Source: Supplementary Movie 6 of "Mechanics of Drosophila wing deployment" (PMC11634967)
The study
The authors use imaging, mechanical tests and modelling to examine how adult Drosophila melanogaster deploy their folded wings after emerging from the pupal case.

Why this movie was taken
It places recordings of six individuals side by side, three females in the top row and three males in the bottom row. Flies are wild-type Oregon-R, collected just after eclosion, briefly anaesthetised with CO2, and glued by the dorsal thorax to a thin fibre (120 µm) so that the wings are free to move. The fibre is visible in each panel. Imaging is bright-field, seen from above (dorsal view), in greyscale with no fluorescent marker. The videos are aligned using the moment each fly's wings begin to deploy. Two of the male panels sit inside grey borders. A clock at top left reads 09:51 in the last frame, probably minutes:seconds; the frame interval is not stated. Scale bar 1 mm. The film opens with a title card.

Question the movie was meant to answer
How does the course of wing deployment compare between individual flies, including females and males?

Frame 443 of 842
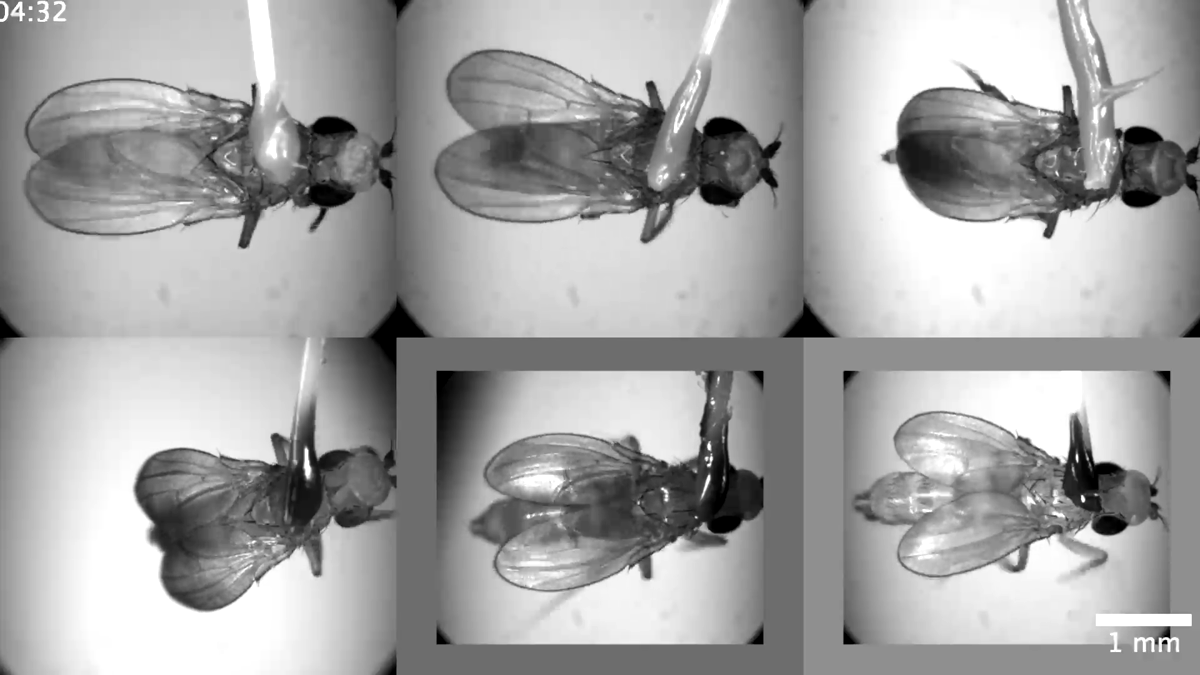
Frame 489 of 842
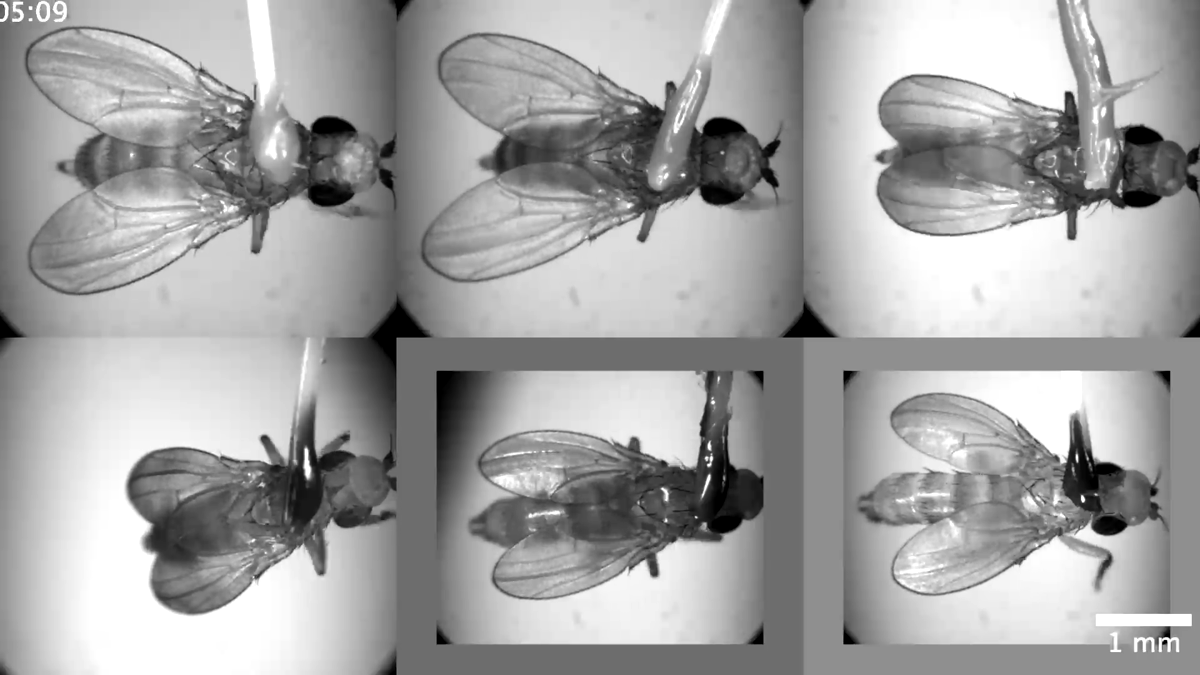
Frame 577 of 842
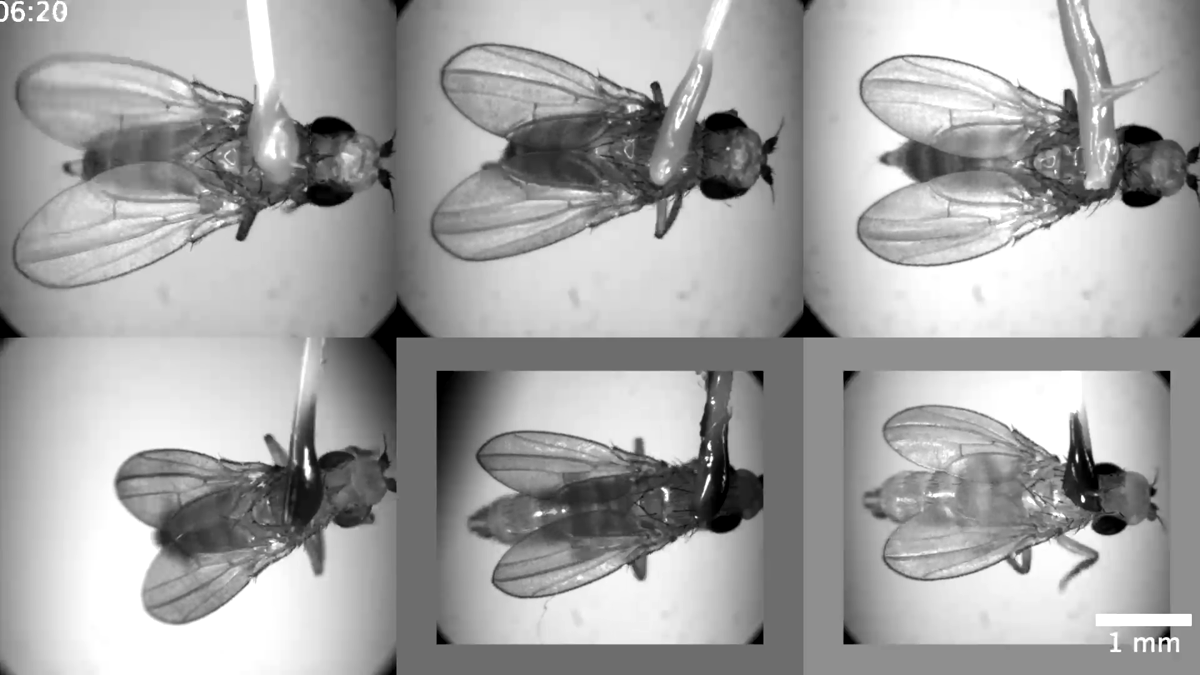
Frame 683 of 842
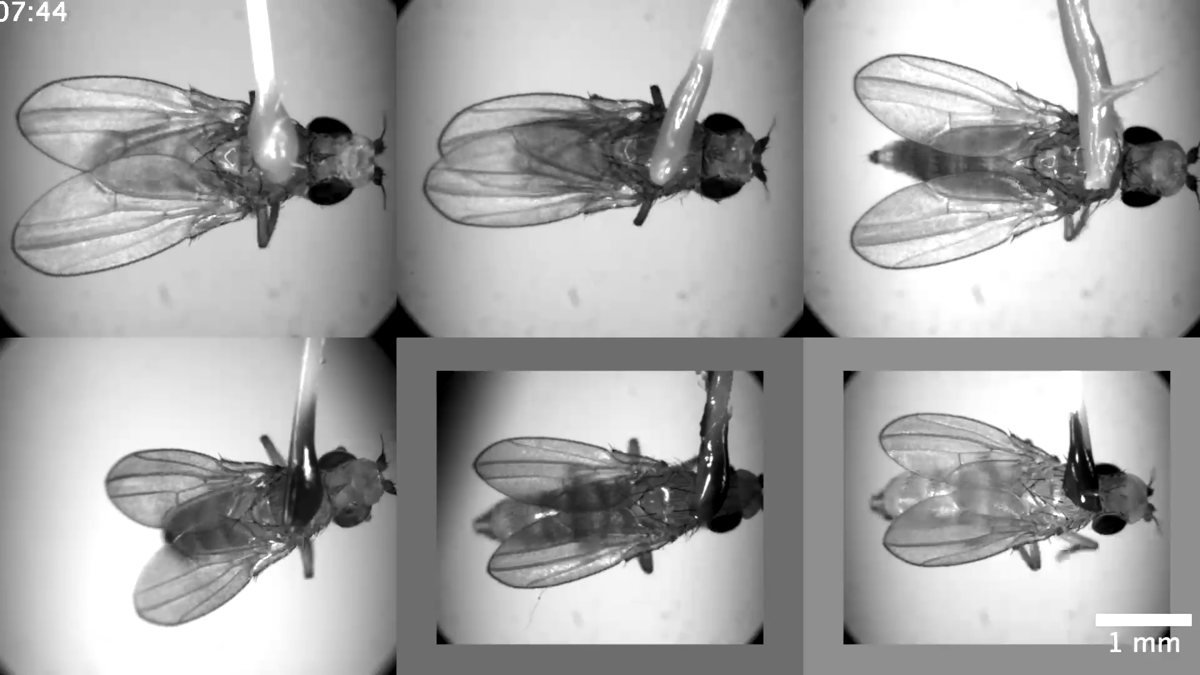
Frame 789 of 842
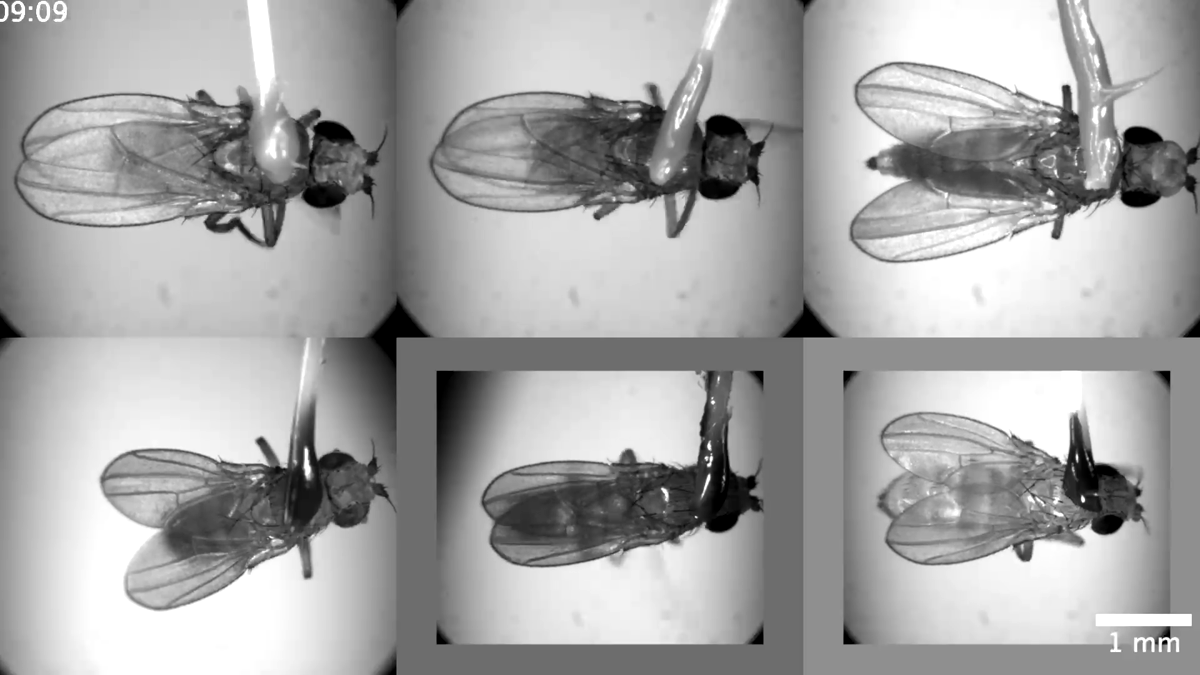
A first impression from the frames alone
Head-bulge deflation and the end of wing growth come in different orders in different flies. Seen: the first two females show little or no further blade lengthening after about 05:09 to 06:20. Their head bulges have clearly shrunk (middle female) or partly shrunk (first female) only by about 07:44. In the first male the bulge begins to recede and the antennae reappear from about 06:39 to 07:17, while his wings are still lengthening slowly until about 07:40. Established: the ptilinum is held out by haemolymph pressure. Inference: if the bulge tracks pressure, early wings stopped while still pressurised, which points to a limit set in the wing (used-up stretch, stiffening, bonding). The late wing kept creeping as pressure fell. This argues against falling pressure being the usual stop signal.

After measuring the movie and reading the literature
Fly wings stop lengthening before the head deflates
In four of the five flies whose heads could be scored, the new wings were about full length before most of the inflated head pouch went down; in the fifth, the wing outline kept lengthening as the pouch shrank, possibly because a curved wing was flattening.

What could not be tested comes first. No fly here has a pressure recording, no wing was re-pressurised after its plateau, and the exceptional male has no side view. Order of events is seen; cause is inferred.

A newly emerged fly inflates a pouch on its head (the ptilinum) and drives haemolymph into its wings. In four of five scoreable flies the wing is near final length before most of the pouch is withdrawn. In F1, a side view of apparently the same fly gives 98% of maximum length by 05:22, with the main collapse at about 07:36-08:05. F2 peaks in length near 05:22 and its head retracts mainly after about 07:20. F3 levels near 07:17 with the pouch out to the end. M3 is level from about frame 481 and retracts gradually, mostly later. M2's head is cropped.

M1 is the exception: his pouch starts to recede near 06:05 with the wing at about 90% of final projected length. But his gain is distal to the posterior crossvein, +20% against -4% and +7% proximally. The paper describes a downward-curved wing that later flattens, which would lengthen a top view without stretch. "Creep as pressure fell" is not established. In Movie 13 a nearly expanded wing folds back, which the authors attribute to early loss of pressure; M1's did not.

The pouch is also a doubtful gauge. In Movie 5, one fly with a pressure trace, the wing is within 1% of final length by frame 492. Most pouch withdrawal follows at frames 514-551, with plotted pressure still about 2.8-3 kPa. A lagging capillary could explain this, and the paper's text says deflation coincides with the pressure drop.

The broad conclusion rests better on the authors' data. Supplementary Fig. 13 shows stretch levelling with pressure still high in three of four flies; in the fourth it peaks and then falls back around the pressure drop, which fits less well. Fig. 5c compares stretch traces with a model that levels at constant pressure, though the flies scatter widely. Whether stiffening, bonding or tanning sets the limit is untested.

I score this as real but mainly in the source paper. What the paper does not state is the fly-by-fly comparison of pouch and wing (four of five against one of five) and the one-fly mismatch of pouch and pressure. The deciding test is a side view with simultaneous pressure, measuring vein arc length.

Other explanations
1. M1's late lengthening is mostly flattening or untilting of a downward-curved distal wing. For: the gain is beyond the posterior crossvein (+20%) against -4% and +7% proximally; the paper describes late flattening, and F1's side view shows it. Against: distal stretch would look the same; no side view. About 55%.

2. M1 keeps stretching while pressure falls. For: projected length gains about 9%. Against: gain is distal only, and in Movie 13 a wing that loses pressure early folds back rather than lengthening. About 20%.

3. M1's pressure stayed high while the bulge was withdrawn. For: the Movie 5 fly does this. Against: one fly, and its capillary reading could lag. Compatible with 1. About 50%.

4. Head pitch mimics bulge change. Against: bulge texture changes and antennae return; F1's side view shows the collapse. Below 5%.

5. Falling pressure is the usual stop signal. Against: Supplementary Fig. 13 (levelling while pressure is high in 3 of 4) and Movie 5, which may be one of those same four flies. For: the remaining trace is ambiguous. About 12%.

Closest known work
PMC11634967 (source, opened) is nearest: same process, with constant-pressure deployment, later pressure fall and ptilinum deflation, and pressure with stretch in 4 flies. Left as new: the fly-by-fly bulge comparison (4 of 5 against 1 of 5) and the Movie 5 bulge-pressure mismatch (1 fly).
PMC6936260 (opened, passages only): abdominal contractions drive haemolymph for wing extension; no ptilinum match and no stopping time found.
PMC10113369 (cicada, abstract only) and PMC10448111 (Drosophila timing, abstract only): not opened.
PMC2717795 (Peabody et al. 2009): tried, not available, so prior reports of variable order there cannot be excluded.

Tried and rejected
Costal-bristle-to-tip tracking hit its distance cap or the wrong structure in the female panels. A largest-silhouette tip finder caught the abdomen or image edge. Head segmentation failed in F1 because its bulge is bright, and F1's front trace has false stretches, so its kymograph and side view were used. Automatic Movie 5 tip tracing failed and its pressure marker merged with the wing outline; both were replaced by gridded enlargements read by eye. The M1 tip in a check was stuck at 61 px and replaced in a check. M3's automatic wing trace followed other structures and was replaced by a check. Lengths are 2D projections; errors of several per cent from tilt remain.

